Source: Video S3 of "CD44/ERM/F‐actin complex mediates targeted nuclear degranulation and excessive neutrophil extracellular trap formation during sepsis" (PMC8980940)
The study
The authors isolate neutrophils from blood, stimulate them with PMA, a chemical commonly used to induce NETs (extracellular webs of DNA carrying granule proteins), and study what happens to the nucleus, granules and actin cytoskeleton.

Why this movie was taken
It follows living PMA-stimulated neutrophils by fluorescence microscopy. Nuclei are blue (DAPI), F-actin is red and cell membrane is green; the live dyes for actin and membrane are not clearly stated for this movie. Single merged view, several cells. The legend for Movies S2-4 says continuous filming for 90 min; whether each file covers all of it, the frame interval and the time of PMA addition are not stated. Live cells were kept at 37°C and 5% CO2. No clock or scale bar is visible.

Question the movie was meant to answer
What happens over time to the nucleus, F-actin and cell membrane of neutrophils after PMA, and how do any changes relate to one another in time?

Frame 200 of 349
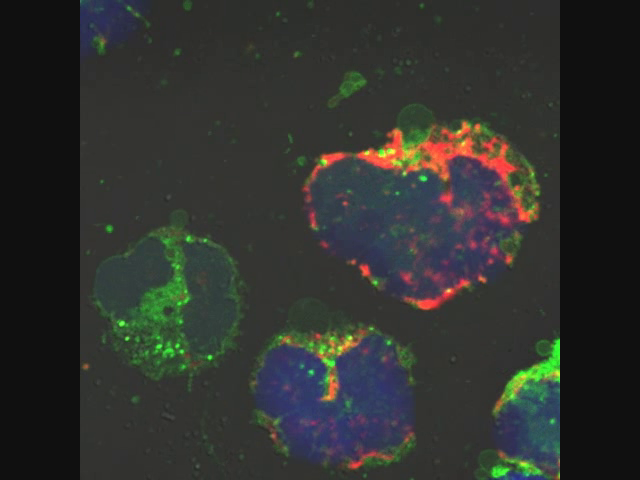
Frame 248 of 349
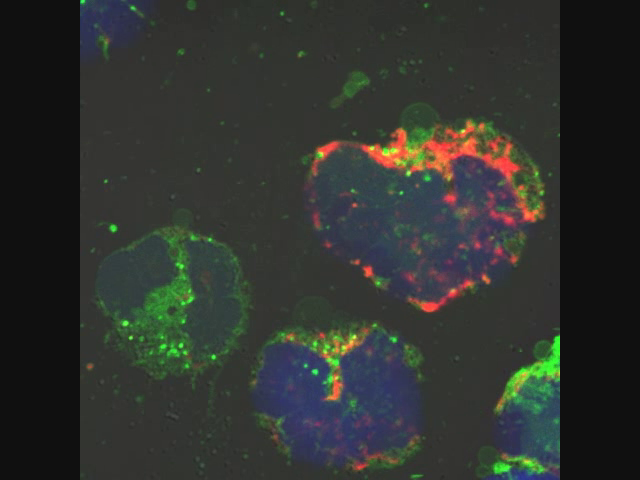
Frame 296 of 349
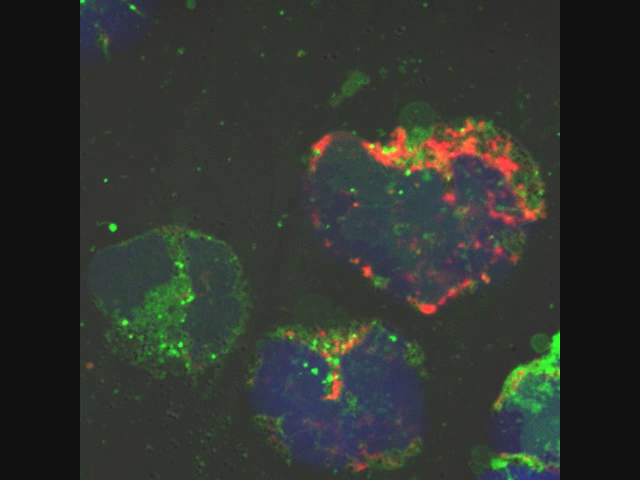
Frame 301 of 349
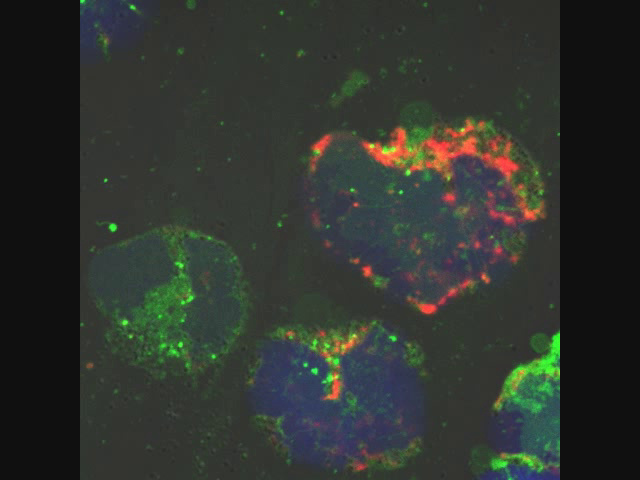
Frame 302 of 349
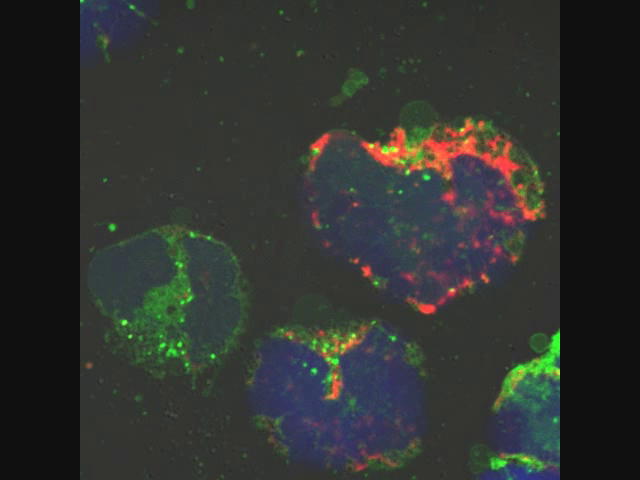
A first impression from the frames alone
Chromatin release from a cell whose outer surface had already collapsed, implying a second, later barrier. Frames: one lobe swells from about 200, its thin rim breaks up at about 326-338, and faint DAPI-labelled material spreads past the old margin while granules stay fairly sharp. Earlier notes: this cell's smooth outer surface collapsed in the preceding film, yet the lobes stayed bounded for most of this one. Inference: the last barrier is probably the nuclear envelope with adhering membrane. That gives the order plasma membrane first, envelope second, whereas the usual account has the nuclear envelope open first and the plasma membrane rupture last. It may be an alternative route to release or a lytic death with late nuclear leakage.

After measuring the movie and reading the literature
Cell outline collapsed long before its DNA escaped
In one of three whole neutrophils in this field, the swollen outline deflated about 63 time steps before DNA spilled from a nuclear lobe, but whether the late seal was the nuclear envelope or collapsed outer membrane was not tested.

The first reader's observation is real, in one cell of the three whole cells in the field. The tests that would identify the barriers (envelope marker, calibrated impermeant dye, z-stack) cannot be run on this movie, so the proposed order 'plasma membrane first, nuclear envelope second' remains untested.

Files S2, S3 and S4 follow the same cells in order, with about 58 real time points each. In S2 the pale, actin-poor cell becomes a smooth ball. Two left nuclear lobes merge by frame 284, debris appears outside by 290, the outline flattens at 296 and is ragged by 302. Its width falls only about 6% along one line, but does not recover.

The lobes stay sharply bounded for about 63 more steps. Left-lobe dye rises slowly from about zero to 15.5. The rim then fragments at S3 frame 332. Signal outside goes from zero to about 9 in one step while the lobe falls from 15.6 to 10.7, and a cytoplasmic control does not gain. In S4, after a blue intensity jump in all cells, the clouds are about three-quarters as bright as the lobe. Release was abrupt and late.

Several measurements count against calling the collapse a full rupture: no dye step, dye already rising in the right lobe, no fall in peripheral membrane dye and no change in granule flicker. The last rim carries membrane dye and is the cell's outer edge, so it may be draped plasma membrane. The lobes had merged before the collapse, as in the closest opened study, where lobe merging and lamin tearing come near the start of expansion (PMC6138659). The paper's blots show lamin B1 in cytoplasm within 20 minutes.

The long delay did not repeat. Neither neighbour showed a whole-outline collapse. One S1 cell lost red cytoplasm at frames 168-180 and its lobe broke from 188, a gap of a few steps only. The unstimulated and cytochalasin B cells, one each, kept their nuclei and outline.

The paper says only that the membrane is 'deformed and ruptured'; its lamin and membrane images are fixed cells and do not order these events. A 2020 study that may already report early membrane leakage could not be opened. The most likely reading is a variant of known swelling-driven release, with one remaining novelty: the long gap between outline collapse and release in one cell.

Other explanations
1) Deflation of a still-sealed or resealed cell, with the f332 tear the true final plasma-membrane rupture, the textbook order. For: no dye step, slow dye rise over about 60 steps, membrane-dye rim at the outer edge, earlier lobe merging; a neighbour also formed a large bleb in one step without collapsing (S2 f80-86). Against: debris and a scalloped, unrecovered outline. About 0.3.
2) Truly reversed order, intact nuclear envelope as last barrier. For: bounded lobes for about 63 steps. Against: no marker, lobe merging first, membrane-dye rim; an intact envelope with pores should not itself slow a small dye (established knowledge). About 0.1.
3) Artefact of focus, gain or bleaching. Against: reciprocal inside/outside change, control region flat, gain jump only later. The cell was out of focus early in S2, but its outline was sharp through collapse. About 0.05.

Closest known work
Nearest opened: PMC6138659 (Neubert 2018; passages read). Same: live PMA neutrophils, lobes merging, lamin B1 tearing near the start of chromatin expansion, rounding, swelling-driven rupture. Differs: there membrane rupture and NET release coincide. Left as new: in 1 cell, outline collapse about 63 steps before release.
PMC9907214 (2023 review; passages read): nuclear envelope as first barrier, plasma membrane later; opposite to the reader's order.
PMC7502743 (Thiam et al. reply; read): early actin disassembly and a fixed event order; does not give this membrane order.
PMC7132277 and PMC8499668 could not be opened. From memory, Thiam 2020 reports plasma-membrane permeabilisation before envelope rupture; an untested lead that would make this ordinary.
PMC11384698: search listing only.

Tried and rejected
Small fixed ROIs suggested the left lobe excluded dye long after the right; larger blue-minus-red ROIs cut the early gap to 2.8 against 3.9, so lobe-by-lobe dye exclusion is not claimed. Watershed lobe areas, whole-cell areas and the radial rim tracker were wrong or unstable and discarded. Granule flicker gave no step at collapse, and peripheral cytoplasm green did not drop (75.2 to 76.8 at f300-306, then 83.5): neither supports lysis. Neighbours gave no collapse.

